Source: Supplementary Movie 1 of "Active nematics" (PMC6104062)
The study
The authors review experiments and theory on active nematics, materials made of elongated units that drive themselves using energy. The main experimental example is a cell-free mixture of microtubules and kinesin motors.

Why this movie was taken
It shows the reference system, with no cells and no imposed confinement or alignment described. Stabilised, fluorescently labelled microtubules (about 1.5 µm long) are gathered into bundles by the polymer PEG and cross-linked by streptavidin clusters of biotinylated kinesin, fuelled by ATP. The material forms a thin layer where the watery mixture meets an oil (viscosity 0.05 Pa s). Single panel, fluorescence confocal microscopy: grey level is microtubule fluorescence, so dark areas have few or no microtubules. Green dots are an overlay, not a stain; they mark tracked positive (+1/2, comet-like) topological defects, points where the alignment of the bundles is undefined. The printed clock runs from 00:00 to 01:38, apparently min:s, about 1 s per distinct frame (units not printed). Scale bar 100 µm.

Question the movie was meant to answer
How do the alignment of the microtubule bundles and the tracked defects behave over time in this layer?

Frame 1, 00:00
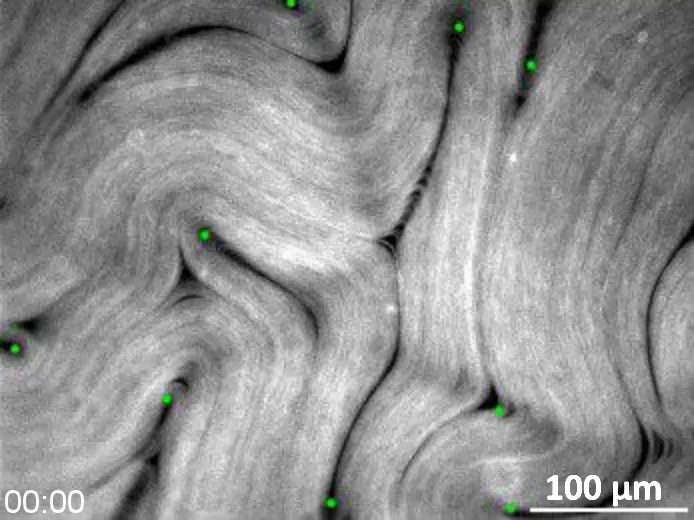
This layer is a cell-free material in which kinesin turns ATP into motion. PEG crowds short, stabilised microtubules into bundles, and each streptavidin-linked kinesin cluster can grip two neighbours at once. As motors step toward plus ends, antiparallel pairs slide apart and the bundle lengthens. In earlier work, this extension makes aligned bundles buckle and bend until the alignment breaks, creating a +1/2 and a -1/2 defect together. The +1/2 is asymmetric, so active stress propels it, whereas the threefold -1/2 has no such self-propulsion. The movie asks how alignment and the tracked +1/2 defects evolve.

The layer is already well ordered locally but strongly bent over larger distances: fine striations run parallel over many tens of micrometres, then sweep through arches. Individual microtubules are not resolved. Dark, microtubule-poor cracks separate some domains, and several of the nine marked defects sit at crack ends. In the close-up, bundles wrap around a marked comet-like head trailing a dark crack, while about 30 µm away three bundle domains meet around a triangular void, the form of an untracked -1/2 defect. The two may have arisen as a pair or be approaching each other; one frame cannot tell. Such distortion suggests motor activity was under way before recording began, though motion is not yet shown.

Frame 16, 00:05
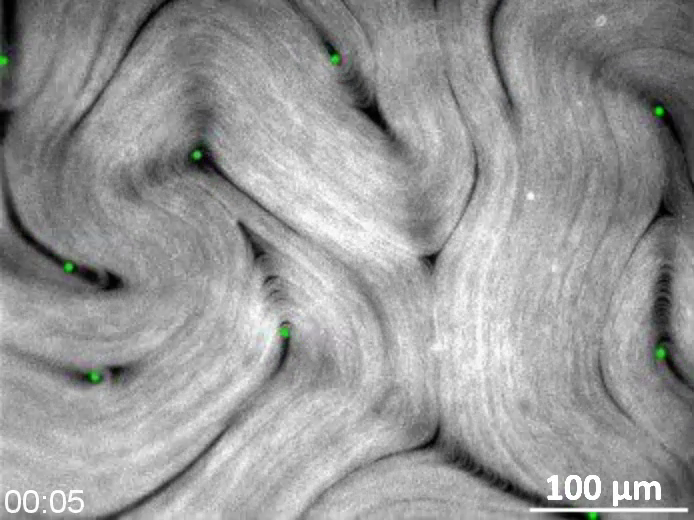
The layer is actively extending, and its +1/2 defects travel through it head-first. The close-up defect that trails a crack moves about 50 µm, and its gap from the triangular -1/2 void widens from roughly 30 to 65 µm. That argues against the approach I considered earlier, though their birth went unseen. A second comet advances about 85 µm and closes on the same void. The bundles arched between them split into a ladder of dark gaps, probably because motor cross-links cannot hold so tight a bend.

Near the lower edge, another +1/2 runs ahead of a lengthening crack still bridged by thin strands. The long, fairly straight bundles beside the centre have bowed into a wave, as expected if sliding extends them until they buckle.

Nine defects are marked again, but not the same nine: some left the field, others appeared at its edges, and one vanished beside a crack tip, probably by annihilating with a -1/2.

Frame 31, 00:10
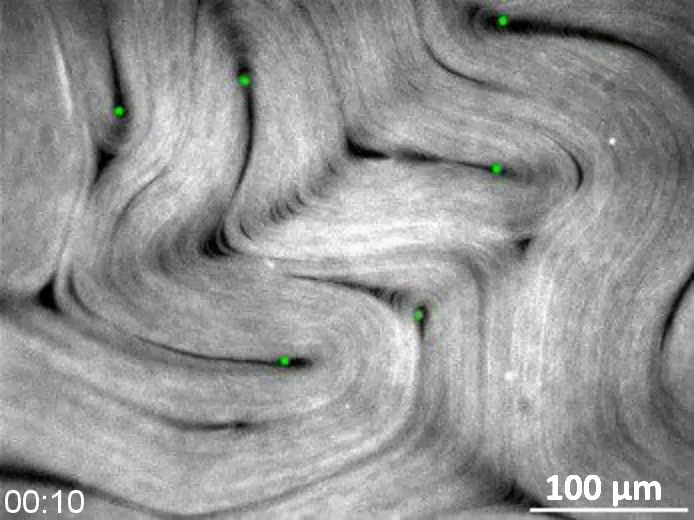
Motor-driven extension is now visibly separating opposite defects. The comet at the sharp upper bend, already receding from the first -1/2 void, turns into the arched bundles above and leaves a new triangular void, about 100 µm behind by 00:10 and joined to it by a crack. On the void's far side the bent bundles dim and open rungs. This resembles pair creation from a bend, although the comet was already marked there. Meanwhile its old crack closes, showing that bundles can rejoin, probably through depletion and motor cross-links. The second comet, which had been closing on the first void, has not annihilated: strands still cross the wedge-shaped slit between them.

A second crack pulls apart similarly: a newly marked +1/2 leads one end, while the other becomes triangular and loses its marker, so that marker was probably misplaced.

The lower-left comet advances about 150 µm at a steady pace, partly carried by rightward flow. If the clock is in seconds, that is 30 µm/s, well above the roughly 2 µm/s reported for a related bulk microtubule fluid driven by other kinesin clusters (PMC10165807), so the units need caution.

Markers fall from nine to six, but two defects left the field and one slit persists unmarked: this is not a measured annihilation rate.

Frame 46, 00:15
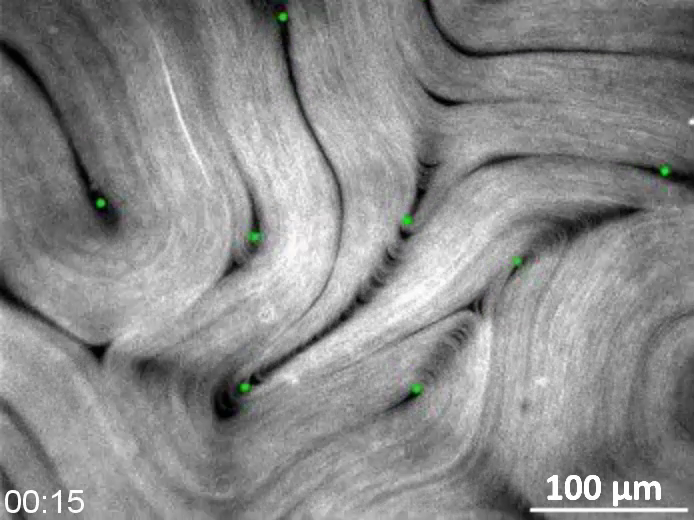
Motors are now turning a sharp bend into a new +1/2 defect, the clearest creation inside the field so far. The central bundles, presumably still extending, fold into a hairpin, and the row of gaps across the bend grows from about 105 to 200 µm. Strands still bridge it, so cross-links probably fail bundle by bundle rather than all at once. A comet-like end is marked from 00:13 and drives downward. The marker near the upper end sits beside a triangular void, so its identity is doubtful.

The lower comet slows from roughly 30 to 7 µm per clock second as the bundles between it and a -1/2 void split. Farther left, another +1/2 and the void ahead travel together while their gap shrinks from about 33 to 21 µm, so flow also carries -1/2 defects. Either pair may annihilate; neither has.

Markers rise from six to eight, but one entered from the left edge and one left at the top, so this is not a net creation rate.

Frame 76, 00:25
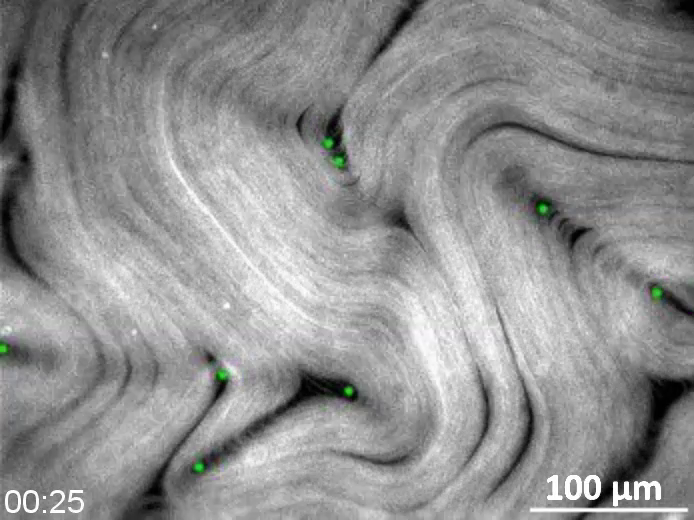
The layer is now repairing old cracks and tearing new ones. Both pairs I flagged probably annihilated: their +1/2 markers go by 00:16, then the left void disappears and the right-hand gaps narrow to a slit and merge into curved bundles. The 200 µm hairpin crack also largely closes, while the -1/2 void at its top remains. Its doubtful upper marker slid down the closing seam and vanished, so it did not mark that void.

Renewed bending then opens fresh sites. The left-hand comet travels about 200 µm; from 00:21 its head swells into a triangular void, a second marked end appears at 00:22, and by 00:25 the two ends sit about 107 µm apart on either side of a triangular corner. The overbent head has probably split, adding a ±1/2 pair. A hairpin near the top forms another comet by 00:20, now about 50 µm from the surviving void; its marker doubles at 00:25 with the two ends only about 14 µm apart. One core may be counted twice, but rungs opening beside it suggest this head is also beginning to split. On the right, a kink splits into a ladder of gaps.

Markers go from eight to three, then back to eight, but only the left-hand comet clearly persists: a similar count hides rapid turnover, partly through the field edges.

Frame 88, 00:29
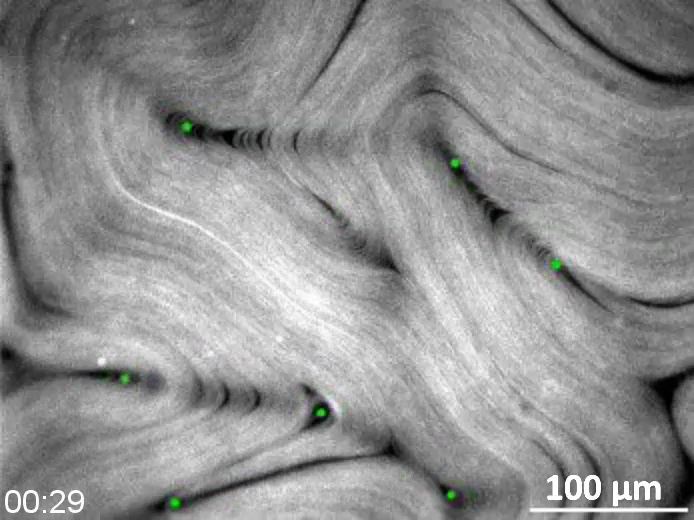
Active extension is now pulling the fresh tears apart. In the lower tear, the two marked ends separate from about 105 to 175 µm while the triangular -1/2 corner stays between them. This supports the pair creation I inferred there. One comet runs about 90 µm down and right, and the broad gap behind it narrows to a seam as bundles close in. The central bundles, folded into an S at 00:25, straighten into a long diagonal band, so shedding defects probably relieves bend.

The upper head does split: its two marked ends part from 00:26. One moves about 90 µm left, tearing a ladder through the arched bundles; the other turns toward the old -1/2 void and loses its marker by 00:29. A faint seam, a few rungs and the void remain, so annihilation is possible but incomplete.

On the right, the ladder's two ends shift together by about 65 µm, pointing to transport by flow rather than lengthening. Seven of eight markers can be followed throughout, a calmer spell than before.

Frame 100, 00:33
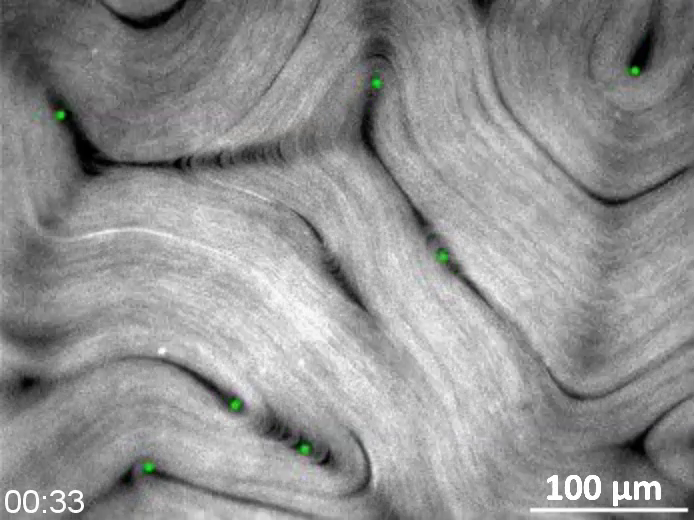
Motor-driven stretching now lengthens the right-hand tear at one end while it heals at the other. The upper +1/2 runs about 70 µm, first along the tear's line and then turning up into the arched bundles; the lower +1/2 drifts leftward. Their separation grows from about 90 to 117 µm, so flow alone, which I favoured earlier, is not enough. Between them sits a small triangular void, probably a -1/2. The lower comet's gap to it shrinks from roughly 50 to 28 µm as rungs close, so annihilation is possible but unseen.

The upper-left comet travels about 80 µm, turning upward and leaving a triangular corner, while its ladder spreads until it nearly meets the right-hand tear. A brief double marker accompanies the turn, so pair creation there is uncertain. The unmarked central seam barely shortens, weakening my suggestion of annihilation.

In the lower tear, one comet and the -1/2 corner exit below, while another comet enters the field from the top. A second lower comet's dark head thins to a crescent and loses its marker at 00:31; at 00:32 a marker returns on the rungs about 30 µm behind it, so it may not be the same defect. The count stays at seven, again hiding turnover.

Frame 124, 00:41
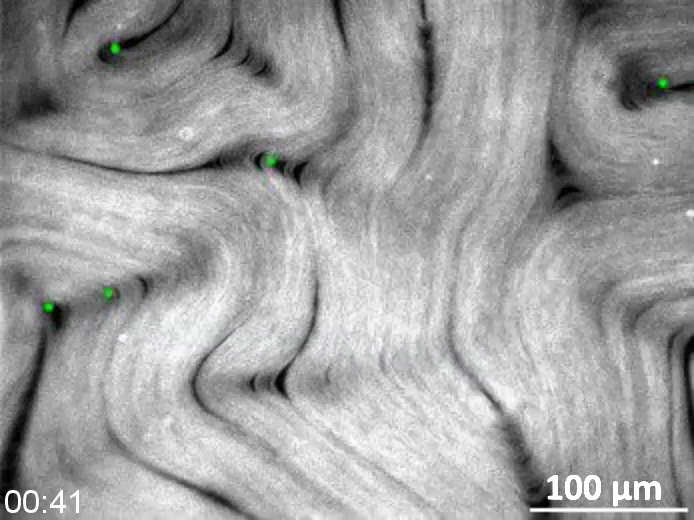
Motor-driven extension is now folding aligned bundles into sharp kinks and tearing them open. Two central seams, healed by about 00:36, bend into chevrons by 00:39; gaps open between them by 00:41, with a triangular corner but no marked +1/2 yet. On the left, a dim bent band becomes a ladder and gains a marker, so kinking precedes tearing. The dimness probably reflects thinned microtubules, though tilt could contribute.

The upper-right comet runs about 210 µm head-first toward a V-shaped fold by 00:40. The fold sharpens into a triangular void, rungs open between them, and by 00:41 the marker is gone and one seam remains, so annihilation with a -1/2 is likely. The comet now at upper right is a newcomer. The long tear's lower +1/2 vanishes as that tear seals, favouring the annihilation I left open, while its upper partner exits.

Only the lower-left comet, which advances about 120 µm, persists from the original seven. The new marker on the upper ladder adjoins a triangular corner, so its identity is doubtful.

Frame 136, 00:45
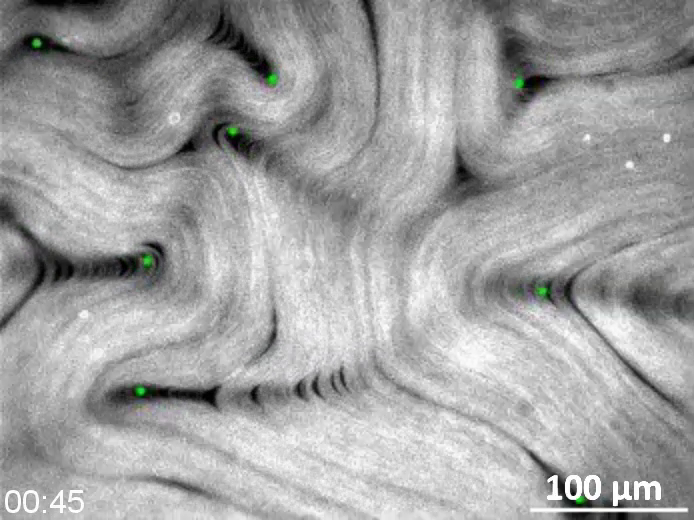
Sustained motor-driven extension now matures the folds into defects. The central chevron gains a +1/2 marker by 00:42; its triangular corner drifts left with it, yet their gap grows from about 33 to 46 µm while new rungs open beyond the corner. The pair therefore separates within a common flow. The left ladder does the same: its comet drives into the bend as the gap to its -1/2 corner widens from about 37 to 67 µm. The older comet beside that corner loses its marker by 00:43; exit or annihilation is unresolved. On the right, a kink carried inward sharpens and gains a comet next to a triangular corner by 00:44.

The upper-right comet travels about 90 µm, but the -1/2 void ahead drifts the same way, so their gap only shrinks from 92 to 68 µm. Arcs now wrap the upper ladder's marker, supporting a +1/2 identity I doubted; a void lies about 28 µm ahead.

Markers rise from five to eight, with three gained at folds inside the field, so creation outpaces loss here.

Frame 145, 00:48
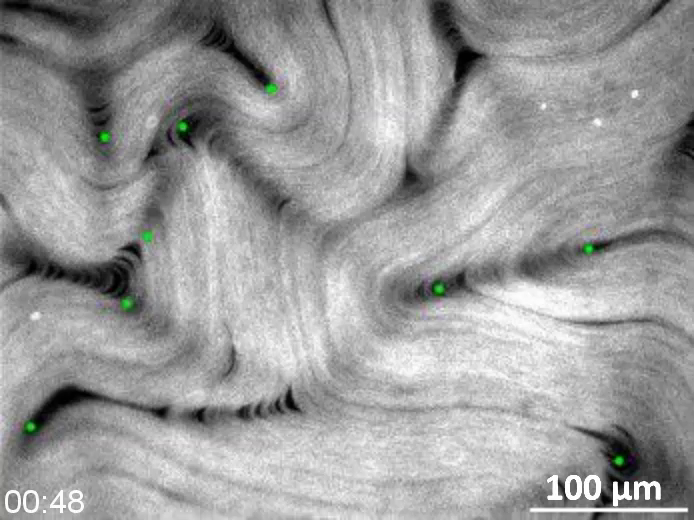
Motor-driven extension now splits one defect head and tears a fresh fold. The left comet's blunt head loses its marker by 00:46, then gains two by 00:47, and these ends separate from about 26 to 45 µm as arched rungs spread between them. If both are +1/2, alignment requires an added -1/2, so this is probably pair creation at an overbent head. Above it, a dim bend opens into a ladder before gaining a marker, again kink first and tear second.

The lower-left comet runs about 73 µm and turns downward; its ladder lengthens from roughly 130 to 170 µm. By contrast, the right-hand chevron's comet drifts about 66 µm leftward with its corner, their gap staying near 17 µm: transport, not separation.

The upper-right comet loses its marker by 00:47, leaving a triangular void joined by a dark seam to the -1/2 void below. That lower void persists, so annihilation is unproven.

Markers rise from eight to nine, including one newcomer from the right edge and one exit at the left.

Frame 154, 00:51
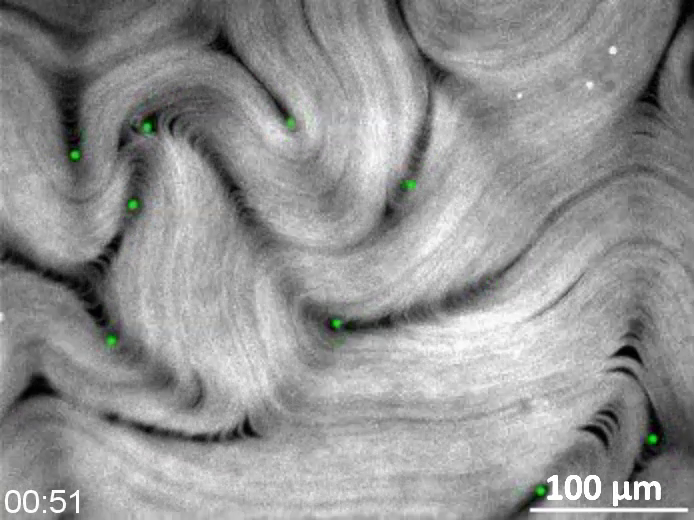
Motor-driven stretching now completes the split of the left comet's head. Its two marked ends run apart from about 45 to 87 µm, while the arched rungs between them gather around a dark triangular junction, the extra -1/2 that pair creation required. Nearby, the dim bent shoulder of the central bundles opens into a long ladder, again thinning before tearing.

The chevron comet runs about 69 µm leftward. The marker behind it follows at a nearly constant 98 µm until 00:50, then disappears, leaving one continuous seam and no clear corner. That comet probably annihilated with the chevron's -1/2, since only one +1/2 should then remain.

The upper-right comet's head has probably split too. A triangular void persists where its marker was lost, one unmarked ladder runs from it to the top edge, and by 00:49 a marker reappears on the lower arm, about 60 µm from the last marked position. This +1/2 nears the lower void, their gap shrinking from roughly 33 to 20 µm. At lower right, bent bundles open two fresh ladders.

The count stays at nine despite one exit at the left and one entry below.

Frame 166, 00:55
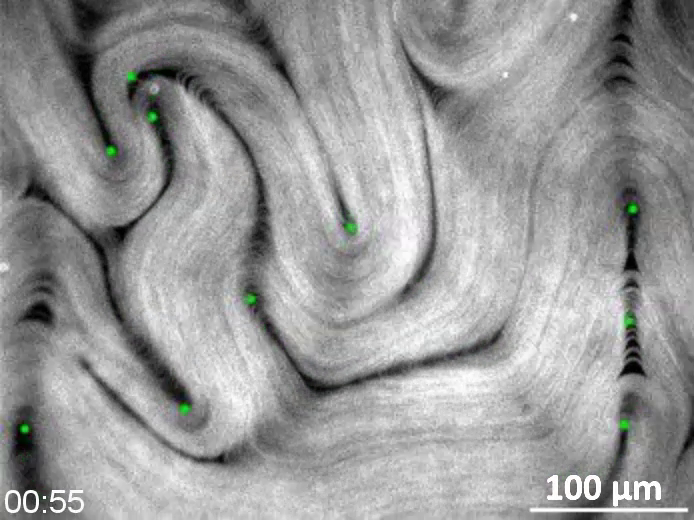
Motor-driven bending now releases a whole row of defects at the right. The two fresh ladders there gain +1/2 markers by 00:52, and each comet draws away from the triangular -1/2 corner behind it (gaps of about 20 to 36 µm and 19 to 31 µm) while both pairs drift upward. Another comet falls into line below and an unmarked ladder opens above, so one continuous line of bend seems to be failing at several places. In earlier work, such kink walls unzip into ± pairs.

The upper-right comet slides to the tip of its seam and loses its marker by 00:54; the void ahead is gone and one smooth curved seam remains, making annihilation likely. The chevron comet turns upward toward the shoulder ladder, nearly joining the two cracks.

The left split widens from about 87 to 187 µm around its -1/2 junction, though a marker dropout makes the total approximate.

Markers rise from nine to ten: two created, one entering, one exiting, one probably annihilated.

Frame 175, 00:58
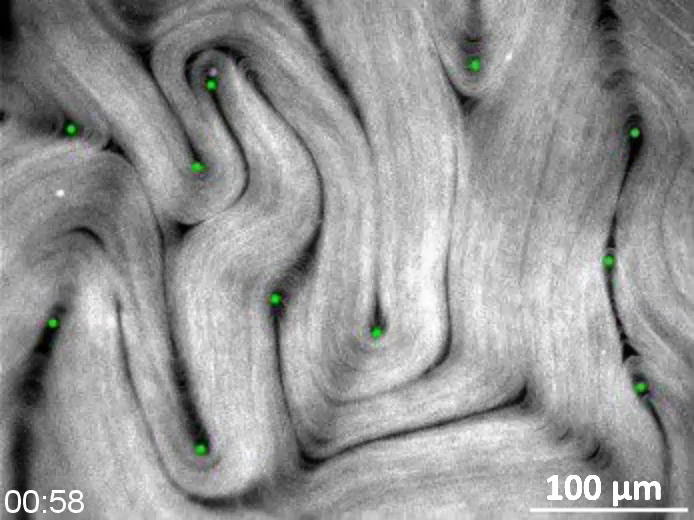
Active extension is now unzipping the right-hand kink line. Its comets all travel up the line, each toward the -1/2 corner shed by the one ahead. The middle comet's own corner falls behind, from about 31 to 60 µm, while the lowest comet closes on that same corner, from 34 to 23 µm. The corner above the middle comet shrinks to a small cone, and the gap between them closes from about 33 to 10 µm as the rungs merge into a seam. Both are still distinct, so annihilation looks near but has not happened. This supports a kink wall failing at several sites and exchanging partners as it heals.

The left split widens further, from about 187 to 231 µm. The shoulder ladder and chevron crack now form one long seam. The central comet drives about 70 µm downward, and beyond the lower seam's tip a fresh bend starts opening gaps.

Markers rise from ten to eleven through two entries, at the top and left edges. Each newcomer lies within about 30 µm of a -1/2 void. The one lost marker is probably a dropout, since its hooked crack end remains.

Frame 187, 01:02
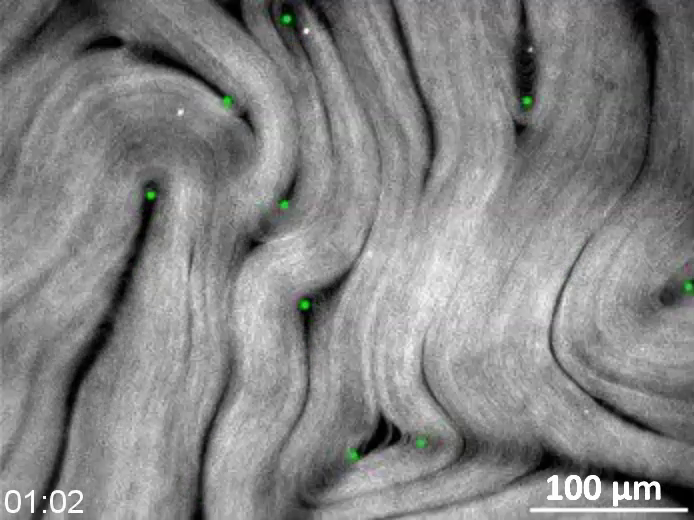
Annihilation now heals the right-hand kink line. The lowest comet reaches the middle comet's -1/2 corner and loses its marker by 00:59; the middle comet's marker goes by 01:00. By 01:02 smooth, curved seams replace both sites, supporting the partner exchange I proposed. Arched bundles carrying another comet then enter from the right.

Extension meanwhile overbends a different head. The central comet drives about 80 µm downward, its blunt end opens a fan of gaps, and by 01:02 two marked ends sit about 44 µm apart around a triangular void. This is probably pair creation, repeating the left comet's earlier split.

On the left, the crack-trailing comet moves about 100 µm, but a bright speck in nearby bundles moves about 90 µm along a similar path, so much of this is flow. Two comets close on -1/2 voids (28 to 20 µm and 44 to 32 µm) without annihilating yet.

Markers fall from eleven to nine: two probably annihilated, one exiting below, one lost near the top (exit or dropout), one entering and one added by the split.

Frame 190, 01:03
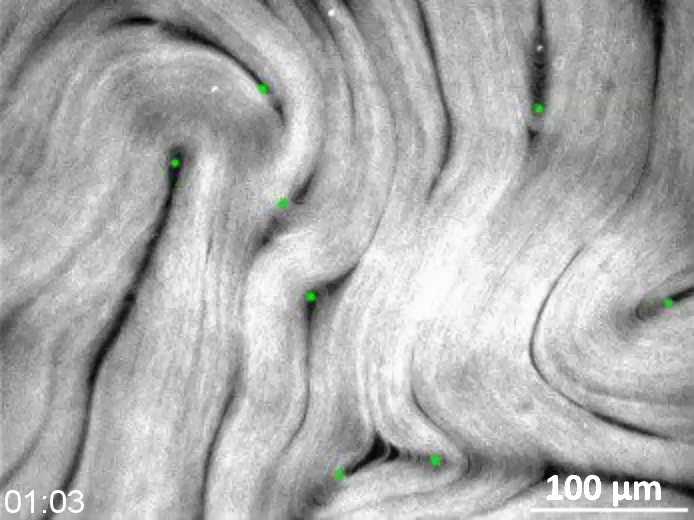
Active extension keeps pulling the newly split central head apart. Within one clock second its two marked ends separate from about 44 to 62 µm, each moving outward and downward, while the triangular void stays between them with stretched strands beside it. This strengthens the pair creation I inferred: two +1/2 defects leaving a -1/2 behind.

Elsewhere, flow does much of the moving. The crack-trailing comet and a bright speck in nearby bundles both shift about 26 µm up and right, and the comet above them moves about 24 µm, keeping its roughly 16 µm gap to the void ahead. The upper-right pair also stays about 17 µm apart. Only the comet between the left and central bundles closes visibly on its void (about 33 to 26 µm), mainly because the void drifts toward it.

Markers fall from nine to eight, probably by exit at the top, since the adjacent bundles move that way. The sudden field-wide brightening is probably a display or exposure change, not added microtubules.

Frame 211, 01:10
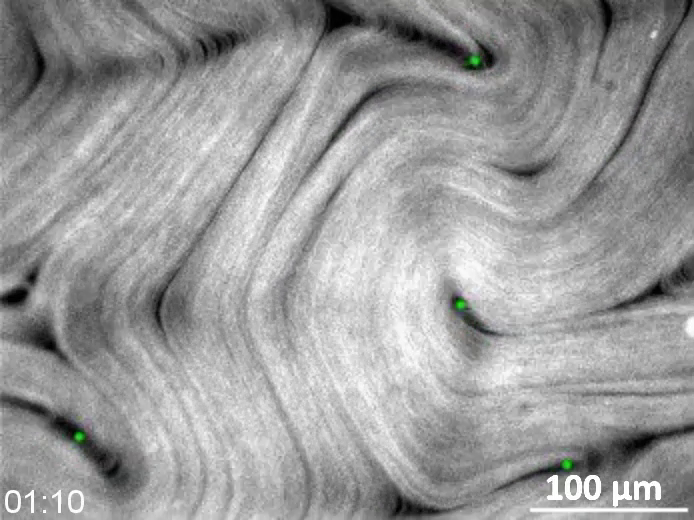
Annihilation now straightens the centre while renewed bending loads the next instability. The central bundles' two comets disappear by 01:06 and 01:07, and their neighbouring voids narrow into smooth diagonal seams. The upper-right comet likewise ends in a seam by 01:07, so all three probably annihilated.

The crack-trailing comet does the opposite: its head swells into a triangular void, then its marker pulls away from it (about 16 to 45 µm over 01:06–01:08) and exits above. By 01:10 a crack also joins this void to the upper comet, suggesting pair creation, although the second +1/2's origin is unclear. The lower split widens from 62 to 91 µm before one end exits.

The right-hand comet travels about 135 µm leftward while a speck above moves about 80 µm the other way, so uniform drift cannot explain it. Long bundles at left buckle into stacked chevrons, and a dim upper-left bend opens into an unmarked ladder.

Markers fall from eight to four: three probable annihilations, two exits and one entry at the left. New tears without markers make this an incomplete count of disorder.

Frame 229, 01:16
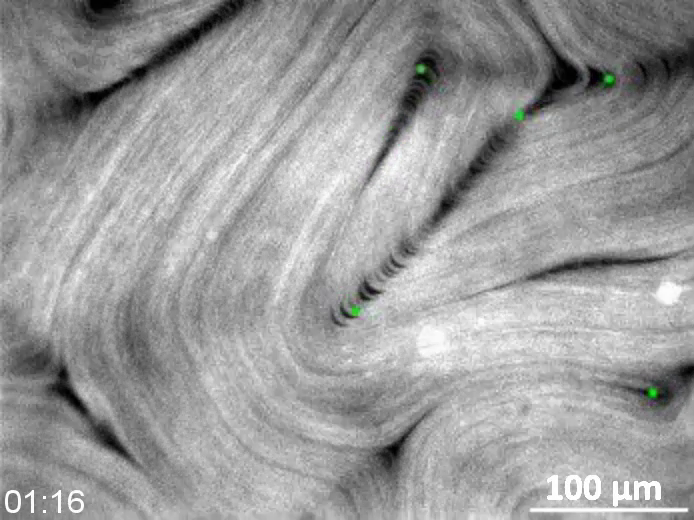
Active extension is now folding the central bundles into two opposing hairpins, each torn open by a +1/2 defect. The right-hand comet turns upward and ends about 150 µm away, while the crack behind it narrows as bundles rejoin. Its marker lags the advancing ladder and doubles briefly at 01:15, so that was probably tracking error rather than a split.

Beside it, shear between upward-moving and neighbouring bundles probably tightens a second bend. Gaps appear there by 01:14, and a newly marked comet drives the opposite way from 01:15.

The upper comet does split. Two marked ends separate from about 24 to 63 µm over 01:14–01:16 around a triangular void, another likely pair creation at an overbent head. One end follows a ladder toward an older -1/2 void, which has blurred into a 170 µm seam; annihilation is unproven.

The stacked chevrons at left, which I expected to fail, relax into smooth arcs instead. Markers rise from four to five: two gained by creation, one lost by exit.

